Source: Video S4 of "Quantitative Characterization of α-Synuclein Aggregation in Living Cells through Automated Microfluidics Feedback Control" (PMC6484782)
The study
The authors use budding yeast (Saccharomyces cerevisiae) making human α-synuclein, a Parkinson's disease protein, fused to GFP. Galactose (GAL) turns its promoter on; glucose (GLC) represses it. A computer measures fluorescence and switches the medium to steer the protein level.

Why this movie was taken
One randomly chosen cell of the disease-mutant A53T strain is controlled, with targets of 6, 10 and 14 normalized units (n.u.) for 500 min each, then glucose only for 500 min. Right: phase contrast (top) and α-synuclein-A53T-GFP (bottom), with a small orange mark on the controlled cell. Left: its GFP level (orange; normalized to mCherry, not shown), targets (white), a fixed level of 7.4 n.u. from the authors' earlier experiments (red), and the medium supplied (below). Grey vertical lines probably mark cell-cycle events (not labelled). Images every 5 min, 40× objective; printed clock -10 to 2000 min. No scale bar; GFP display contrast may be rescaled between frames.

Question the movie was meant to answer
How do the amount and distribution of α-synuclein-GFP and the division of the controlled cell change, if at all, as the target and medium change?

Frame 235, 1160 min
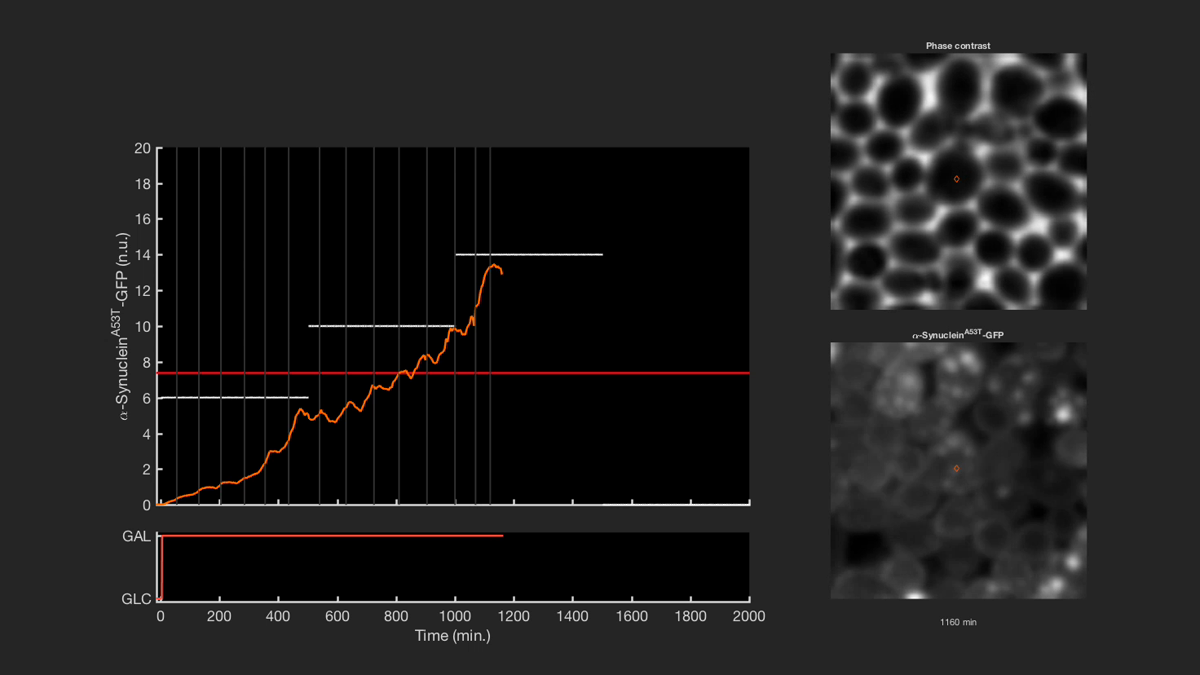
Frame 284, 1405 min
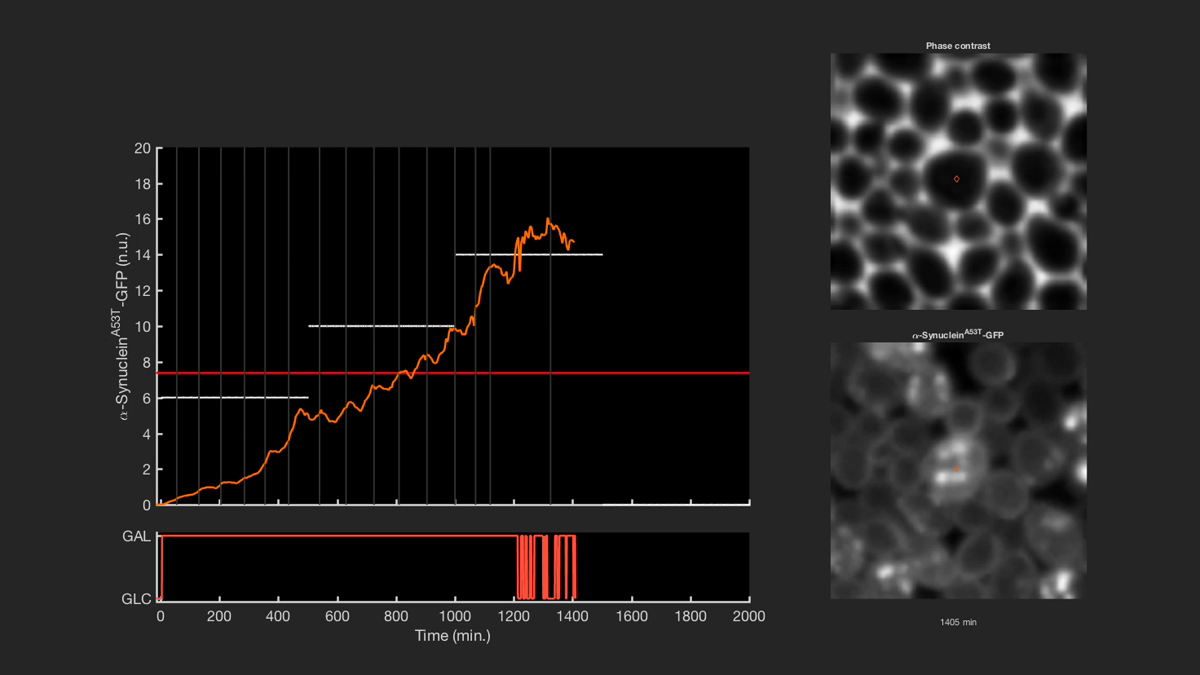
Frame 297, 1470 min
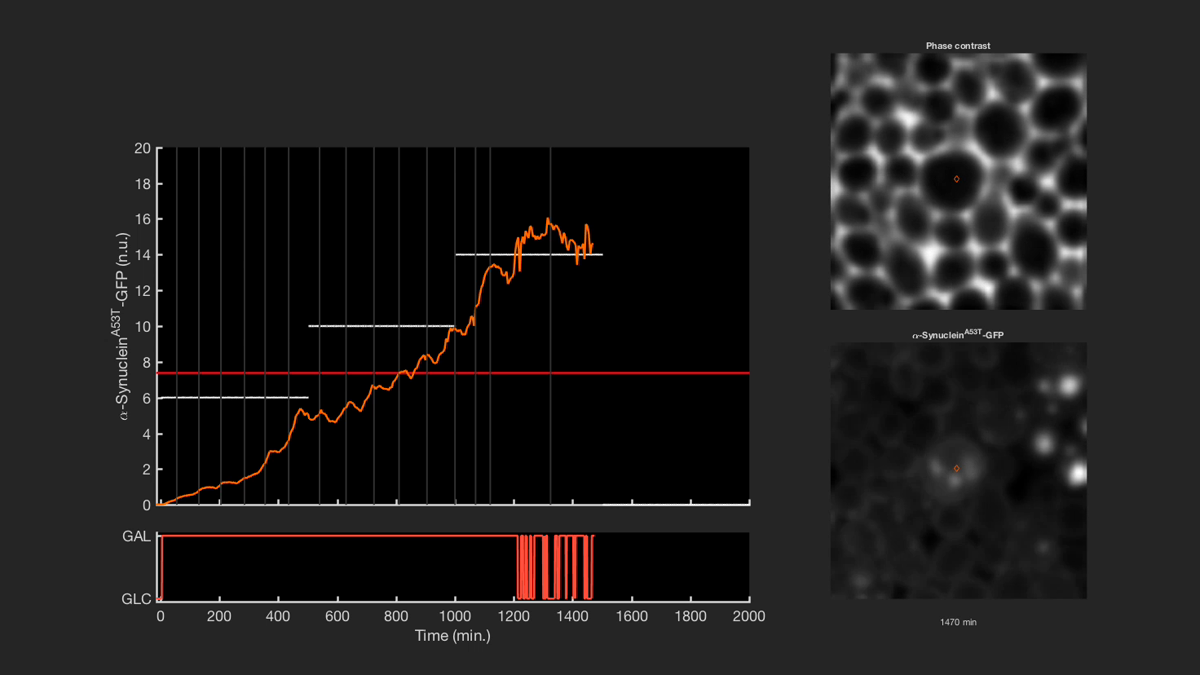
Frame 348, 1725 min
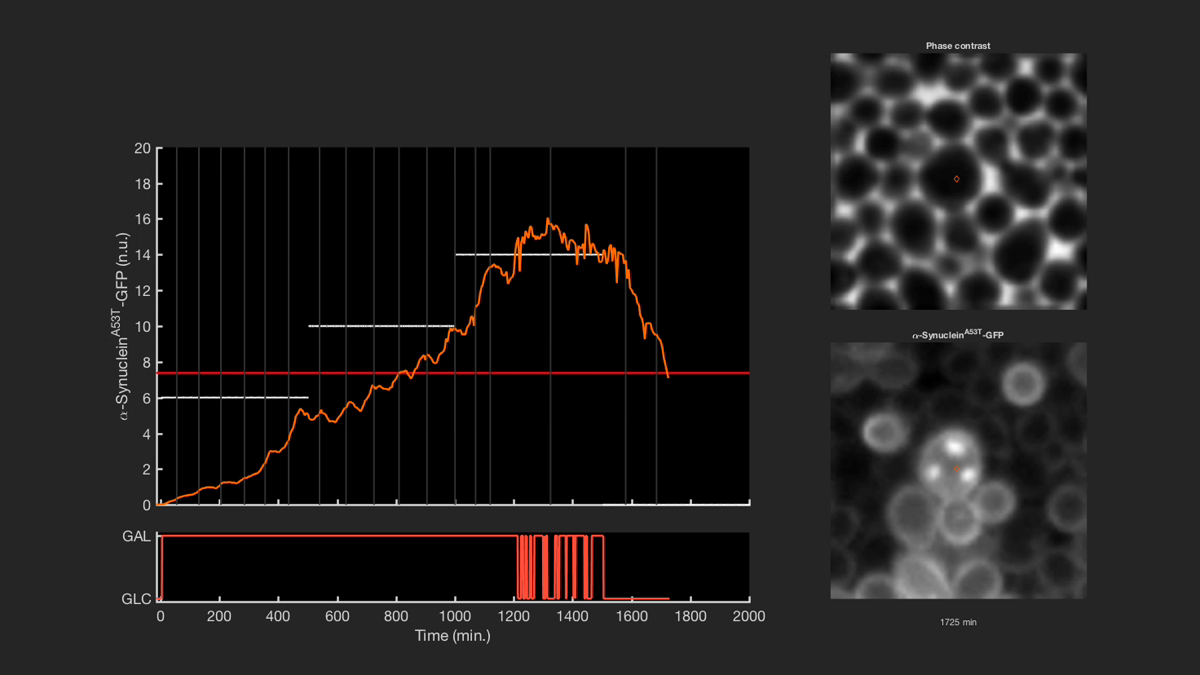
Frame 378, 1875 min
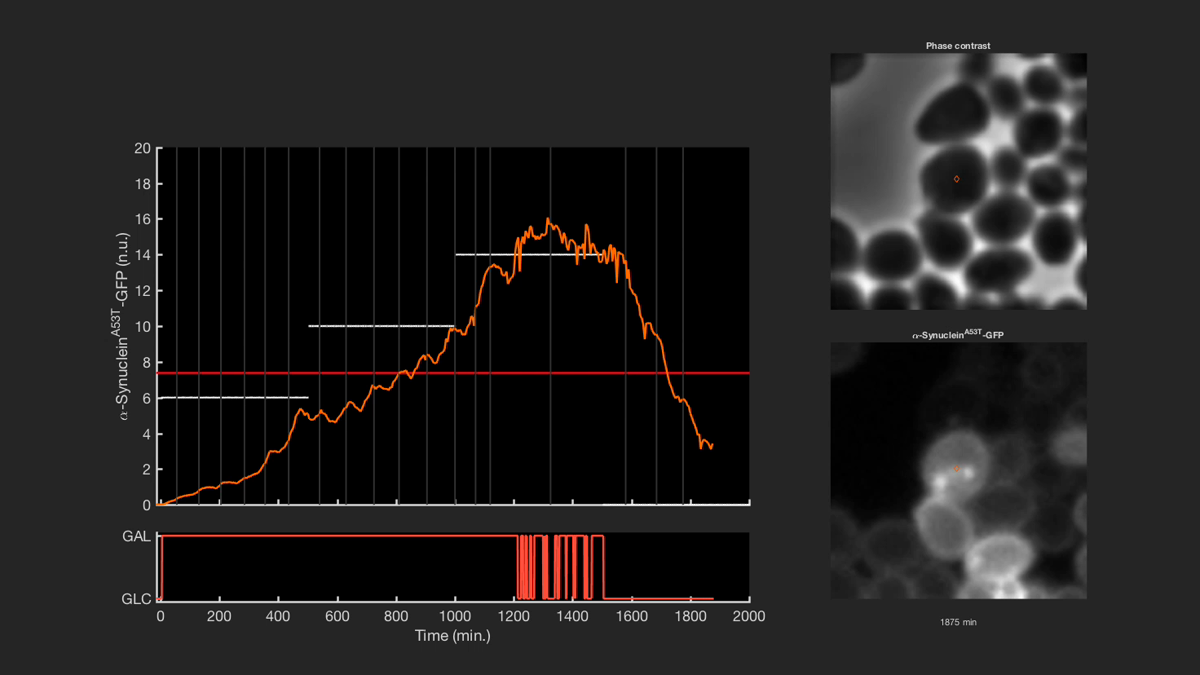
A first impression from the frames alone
Two very long division gaps at high load in an enlarging mother, followed by recovery in glucose. Seen: after lines every 50-105 min, the gaps become about 205 min (1120-1325) and 255 min (1325-1580), then about 105 and 90 min. The cell is visibly larger than its neighbours by then, and a bud is visible near 1685 min. About 14 lines precede the gap, so the mother is also well into its replicative life. The slow phase overlaps more than 12 n.u., multiple foci and rapid sugar switching. Recovery starts while the level is still about 14 n.u. and foci are bright, which fits relief by steady glucose, or the end of switching, better than relief by protein clearance. That inference is not made in the notes.

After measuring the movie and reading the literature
Overloaded yeast cell stalls division, then restarts
One yeast cell packed with clumps of the Parkinson's protein α-synuclein took two to three times longer than usual over two rounds of budding, then returned to near-normal rounds in glucose while the clumps were still there, which is what the paper itself reports.

What cannot be settled comes first: there is no α-synuclein-free cell given the same sugars, so cause is untested, and one comparison went against protein load as a full explanation.

This mother budded about every 75-95 minutes. All 13 gaps between its first 14 lines were 49-104 min; the next two were 204 and 254, then 104, 89, 119 and 60. The first reader's numbers are right. The lines are bud formations, matching Fig 5C. With that figure's division marks, the first long cycle is stretched in both parts (about 114 min budded, 90 unbudded), the second mainly in the unbudded part (about 85 and 169). The mother also enlarged by about 40%. No clear missed bud was seen by eye.

At restart the level was about 13.6 n.u. with several bright foci. Recovery before bulk clearance is therefore seen. Relief by steady glucose or by the end of switching is inference, and only partly supported.

Video S3 is the useful comparison. Its cell had gaps of 160 and 155 min, then 84 and 85 in galactose. Glucose is not required, at least at that load. Yet its level was 7.9-10.2 n.u. while slow and 9.8-8.5 after recovery, and the foci did not fade. Load alone therefore fails to predict cycle length in one of two cells, and recovery follows the end of switching in both.

Three results argue that switching is not the first cause. In two of two cells the current bud had already been attached unusually long when switching began, about 89 and 84 min. Neighbours were not clearly slower than before switching in S4 and were faster in S3. The paper says that cells held below threshold proliferate continuously. Against this, S4 neighbours expanded less during switching than afterwards (ratio 0.62, 90% interval 0.37-0.91; rank test p = 0.11), so some shared slowing remains possible. Age alone is unlikely because cycles recovered.

The paper already reports the core: longer cycles with inclusions, then restart and near-normal duration "despite inclusions still being present". Fig 5C plots each event, Fig 4E shows slowing after inclusions in 64 A53T cells, and Fig 6F gives a median of about 130 min to bud in glucose.

What is left is small: enlargement and phase numbers for one cell, and timing against switching in two. The observation is real, but already published.

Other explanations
1. Sugar switching as the dominant cause (about 20%). For: recovery follows its end in 2 of 2 cells; the 169-min unbudded stretch starts during it; S3 recovers at unchanged load; S4 neighbours speed up in steady glucose, although glucose itself could do that. Against: onset precedes it in 2 of 2 cells. Neighbours in S4 were not clearly slower than before switching (ratio 0.81, 90% interval 0.50-1.13, p = 0.46), and in S3 they were faster during it than before (ratio 1.45, 1.08-1.84, p = 0.046). An S3 glucose pulse at 368-387 min was followed by a 90-min cycle.

2. Adaptation to the load with time (about 10%). For: S3 recovers with galactose on and level above 7.4. Against: nothing measured; not separable from rival 1.

3. Replicative age as sole cause (about 5%). For: 14 lines before the gap, enlarged mother. Against: near-normal cycles return; S3 slows after 7 lines.

4. Missed buds or wrong cell (about 5%). For: crowded field, growth out of focus is possible. Against: the large mother is continuous in the frames viewed from 222 to 336, and the authors' marks agree.

5. Relief by clearance of bulk protein or foci: contradicted at 13.6 n.u. with foci present. Loss of a small toxic pool is not excluded.

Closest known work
PMC6484782 (opened, source): the same cell, slowing and restart with inclusions present. Left as new: about 40% enlargement in one cell, numbers for the phase split, and onset before switching in two cells.

PMC4014446 (passages opened): α-synuclein-GFP yeast moved from galactose to glucose, inclusions followed for 6 h. Same clearance design; population level, no budding intervals in the passages read.

PMC6612645 (passages opened): α-synuclein causes cell-cycle re-entry and S-phase arrest in stationary-phase yeast. Same link to the cycle; quiescent cells, no reversal by repression in the passages read.

PMC9633002 (passages opened): single cells under repeated glucose/galactose shifts with Gal1-GFP; n rose from 102 to 328 by proliferation during 4 h of glucose. Same sugars, no α-synuclein; hours-long phases, not minutes-long pulses.

PMC4635334 (not opened; abstract opening only): mothers keep an aggregate during ageing without general loss of protein quality control.

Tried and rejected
An integer-pixel expansion measure recovered only 0.049/h from a synthetic 0.144/h and was discarded. The subpixel version recovered 0, 0.144, 0.288 and 0.432/h to within about 0.006, but on the movie it gives rates below those expected from the budding intervals, so only relative use is made of it. Failed early mother areas (near 65,000 px) were rejected. Neighbours' buds could not be followed with confidence in the crowded field. GFP was not compared across frames in absolute terms because the display may be rescaled; a check uses ratios within each frame, and in S3 the central patch may include signal from neighbours.

